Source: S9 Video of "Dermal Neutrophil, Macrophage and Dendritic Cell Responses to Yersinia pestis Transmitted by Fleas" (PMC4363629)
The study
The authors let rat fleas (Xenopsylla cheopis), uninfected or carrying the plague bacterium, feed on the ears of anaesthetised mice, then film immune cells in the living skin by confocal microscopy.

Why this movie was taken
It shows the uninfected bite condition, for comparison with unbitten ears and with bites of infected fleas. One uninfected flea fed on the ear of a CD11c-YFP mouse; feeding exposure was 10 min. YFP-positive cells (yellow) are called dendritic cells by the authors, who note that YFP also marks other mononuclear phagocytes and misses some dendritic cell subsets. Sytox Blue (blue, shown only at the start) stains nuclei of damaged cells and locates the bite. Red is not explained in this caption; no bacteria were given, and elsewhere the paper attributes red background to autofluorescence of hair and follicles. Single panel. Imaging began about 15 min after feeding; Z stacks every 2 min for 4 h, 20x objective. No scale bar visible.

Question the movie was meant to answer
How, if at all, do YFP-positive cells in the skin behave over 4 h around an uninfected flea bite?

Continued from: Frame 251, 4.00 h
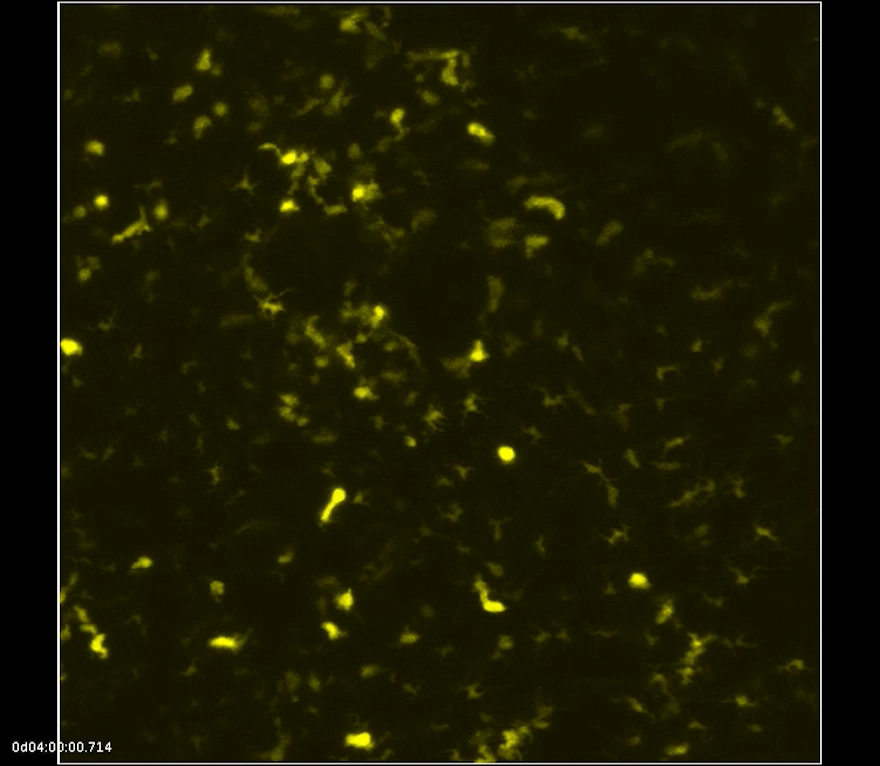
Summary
Skin mononuclear phagocytes form a standing surveillance network: in CD11c-YFP ears studied elsewhere, Langerhans cells were sessile while dermal dendritic cells crawled (PMC2583051). Here the flea left a small cluster of damaged, Sytox Blue-labelled cells amid YFP-positive cells already in place. Times below are on the movie's clock, which starts about 15 min after feeding.

By 25 min, scattered bright, probably dermal cells were withdrawing processes without travelling, and by 75 min several were compact, including the triangular cell near the bite. From about an hour a minority extended new arms or slid, then crawled in bouts and in differing directions; the wedge-shaped cell's body followed its arm, then turned. The perifollicular patch tightened into a loop by 3 h, then opened into strands by 4 h as some members left. Around 3.5 h one small YFP-positive body entered the damaged cluster and stayed. Most star-shaped cells, probably Langerhans cells, held their positions. Retraction and crawling probably reflect actomyosin contraction and changing adhesion, neither of which was labelled.

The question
YFP-positive cells reshaped continually and some crawled, but they formed no ring or crowd at the bite. The area they covered around the damaged cluster did not rise appreciably (about 4% at the start and 5% at the end within the innermost zone, 9% and 8% in the next), and tracked cells approached the bite no more often than randomly chosen points. The same measures do show gathering around damage sites in the companion recordings of infected fleas: coverage rose from about 9% to 19% in the zone around one bite where bacteria were transmitted, and from 4% to 14% at one damage site where none were transmitted. Two exceptions are small and late: the body that entered the cluster, and one former patch cell that closed about half the distance to it.

The movie answers the question partly. In the authors' unbitten ear, YFP-positive cells also reshaped and crawled, and a larger share of tracked cells travelled, so crawling here need not be a response to the bite. One ear per condition, with different fields and mixtures of cells, cannot establish a difference in speed. Recruitment before imaging, small gains in the crowded patch and YFP-negative responders could also be missed.

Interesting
1. Bright cells became smaller and rounder, mostly in the first 50 min, and several stayed so, notably the triangular cell. The outlines of bright cells in the unbitten ear changed less and stayed elongated, so this is not simply what imaging does to every ear. It could mean lost adhesion, a settled activation state, phototoxic stress or a depth shift. The rounding is clear; its cause is unknown. Test with a viability dye throughout, lower laser doses and several bitten and unbitten ears.

2. A small YFP-positive body left the side of a star-shaped cell and settled among the damaged nuclei more than 3 h after the bite. It may be a phagocyte arriving to clear debris, or a shed piece of dendrite. Its arrival is clear; its identity and purpose are guesses. Test with Sytox Blue recorded throughout, a nuclear reporter and finer depth sections, asking whether damaged nuclei are taken up.

3. The perifollicular patch tightened, then loosened, and some members drifted nearer the bite. The follicle may be a niche that cells enter and leave, or bite damage may have disturbed it. The rearrangement is moderately certain, though depth overlap could exaggerate it; a niche is a guess. Test by photoconverting patch cells and comparing follicles near and far from bites and in unbitten skin.

